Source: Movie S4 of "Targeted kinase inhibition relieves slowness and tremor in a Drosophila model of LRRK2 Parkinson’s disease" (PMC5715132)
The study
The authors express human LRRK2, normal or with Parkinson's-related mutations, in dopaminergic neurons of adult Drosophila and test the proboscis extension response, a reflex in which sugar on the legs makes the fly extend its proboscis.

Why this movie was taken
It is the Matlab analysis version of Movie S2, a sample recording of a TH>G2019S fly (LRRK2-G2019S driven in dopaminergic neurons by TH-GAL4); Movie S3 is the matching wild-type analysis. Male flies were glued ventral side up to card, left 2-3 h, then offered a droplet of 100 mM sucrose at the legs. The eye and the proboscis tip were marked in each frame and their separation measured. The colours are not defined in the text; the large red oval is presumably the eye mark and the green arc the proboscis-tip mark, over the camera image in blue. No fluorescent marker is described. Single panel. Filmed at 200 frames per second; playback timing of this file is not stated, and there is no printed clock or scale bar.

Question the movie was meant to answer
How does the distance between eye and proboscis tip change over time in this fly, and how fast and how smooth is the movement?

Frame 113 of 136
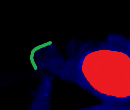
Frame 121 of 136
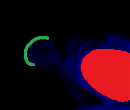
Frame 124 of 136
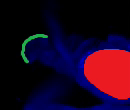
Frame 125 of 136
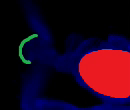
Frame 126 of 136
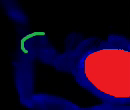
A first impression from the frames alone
A leg stroke resembling proboscis grooming in the middle of a feeding reflex. Seen: the leg's bend moves headward until about frame 116. The leg then crosses the rostrum base at about frames 121-124 and sweeps outward to clear the tip by frame 128, so a slower approach precedes a much faster outward stroke. Known: flies clean an extended proboscis with foreleg sweeps, as cited in the notes. Inference: a grooming program may be competing with or overlapping feeding, and the part-way hold could be a grooming posture instead of failed extension. Only one sweep is seen, so purpose is unproven.

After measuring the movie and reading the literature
Fly's foreleg strokes its half-extended proboscis mid-reflex
In the one sample Parkinson's-mutant fly, a foreleg comes up to the half-extended mouthpart and whips outward along it in about 30 ms, just as a 0.3-second hold ends; it looks like ordinary mouthpart cleaning or leg waving, and a link between the leg and the hold could not be shown.

A fly given sugar on its legs normally extends its proboscis. In the sample LRRK2-G2019S fly it comes part-way out, waits about 0.3 s, then finishes. The first reader saw a leg cross it and asked whether the fly was grooming.

What could not be tested comes first. There is one completed stroke, in one fly, from one angle; no trials with restrained legs or water exist here. The one test of linkage I could run failed to support it: frame-to-frame motion of leg and labellum is uncorrelated before overlap (r = -0.08, 38 steps) and during it (r = 0.23, 16 steps).

The stroke itself is real. It is in the raw recording as well as the marked one. The foreleg stays near baseline until about frame 60, drifts headward, overlaps the labellum in projection at frames 100-116, folds to the rostrum base, and from frame 121 swings outward, leaving by frame 128 at up to 16 px/frame, against under 1 px/frame for most of the approach. It returns to the tip at frames 133-136. In the one control fly a foreleg lies over the mouthparts but does not sweep. With one fly each, nothing follows about genotype.

Moving base to tip over a part-extended proboscis is how Seeds and colleagues score proboscis grooming, so a cleaning stroke is the best reading, at about even odds. Leg waving, routine in tethered flies, is the close rival.

That the hold is a grooming posture is weaker. In favour, the leg starts to move near the start of the hold and crosses near its end. Against, the leg is clear of the proboscis until frame 98, motions are uncoupled, and labellum and tip are already moving outward at frames 118-120, before the leg crosses at 121. A small mechanical effect in the dip at frames 106-116 is not excluded, though the two parts moved in opposite directions just before it.

The paper does not mention leg strokes. It very probably plots this fly: one purple trace in Fig. 4a-iii, read by eye, has the same peaks, dips, end value and times. The leg event so falls within one of the long traces. One trace does not challenge a mean over at least 26 flies per group.

Grooming and feeding are known to alternate and sometimes overlap. This is a single new instance of a familiar movement. Scoring leg position in the authors' unpublished raw videos would show whether it matters.

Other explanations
For the stroke:
1. Leg waving or reaching for the droplet, about 40%. FOR: tethered flies' legs 'wave almost continuously' in PER (McKellar 2020); droplet offered to the legs. AGAINST: this leg was near-still for about 57 frames, and the path runs base to tip.
2. Other (escape-like withdrawal, or droplet adhesion): about 10%; no droplet is visible in S2.
For the hold and release:
3. G2019S-related or ordinary stalled extension with coincidental leg movement: about 60%. FOR: other slow traces in the paper, lack of coupling. AGAINST: close timing at both ends.
4. Leg mechanically holding or dragging the proboscis: about 10% as main cause. FOR: outlines merge f100-116; labellum goes headward about 8 px over f106-116 while the leg does too, and reverses near separation. AGAINST: plateau predates overlap by about 40 frames; labellum goes outward while the leg goes headward in f100-106 (same sign in 17% of 6 steps); outward motion begins f118-120, before the limb crosses at f121; extension continues after the limb has gone.
5. Sugar on the leg touching the labellum triggers completion: about 10%. FOR: overlap precedes completion. AGAINST: overlap was followed first by retraction; no liquid seen on the leg.
6. Tracking or splice artefact: under 2%.

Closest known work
NEAREST: PMC4136539 (Seeds 2014; relevant passage opened): defines proboscis grooming as leg sweeps down a partly or fully extended proboscis. Same movement; there in dust/neural-activation experiments, not sugar PER.
PMC12745933 (2025; passages opened): flies alternate short grooming and feeding bouts and can do two behaviours at once (its Fig. S3 not viewed). Same idea of competition; no PER kinematics or LRRK2.
PMC7316511 (McKellar 2020; passages opened): the proboscis also extends in grooming, and legs wave during tethered PER.
PMC8694699 (passages opened): grooming sweeps and rubs at 5-7 Hz, about 150-200 ms; the 30 ms outward phase could fit inside one, but no cycle is visible.
PMC11026096 (passages opened): head bristle neurons elicit ventral-head grooming, pooled there with proboscis grooming.
PMC5614557, PMC11446845 (passages opened): nothing on this event in what was read.
LEFT AS NEW: only one stroke, in one fly, during a PER hold that the paper measures as slow extension. Searches found no report of this in LRRK2 PER trials.

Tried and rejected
- Overlay or splice artefact: rejected.
- Leg contact as cause of the whole hold: rejected on timing, separate to f98 while the hold runs from f62.
- Stroke as initiator of final extension: rejected; outward motion f118-120, crossing f121.
- Leg-labellum coupling: not found, r = -0.08 and 0.23. Sub-windows of 5-6 steps gave 0.12, -0.33 and -0.97; too short to interpret, and none supports dragging. The test uses horizontal motion only and has little power at n = 16.
- Two different legs mistaken for one: inspected; the bend is continuous to f120, the f121-123 swing is too fast to prove it.
- Frame-difference comparison with S1: uninformative because S1 itself changes more between frames than S2 outside the stroke; not used.
- Labellum template match is weak once the limb covers it (NCC 0.70-0.90, f125-129) and the palp track fails after f133; not used there.

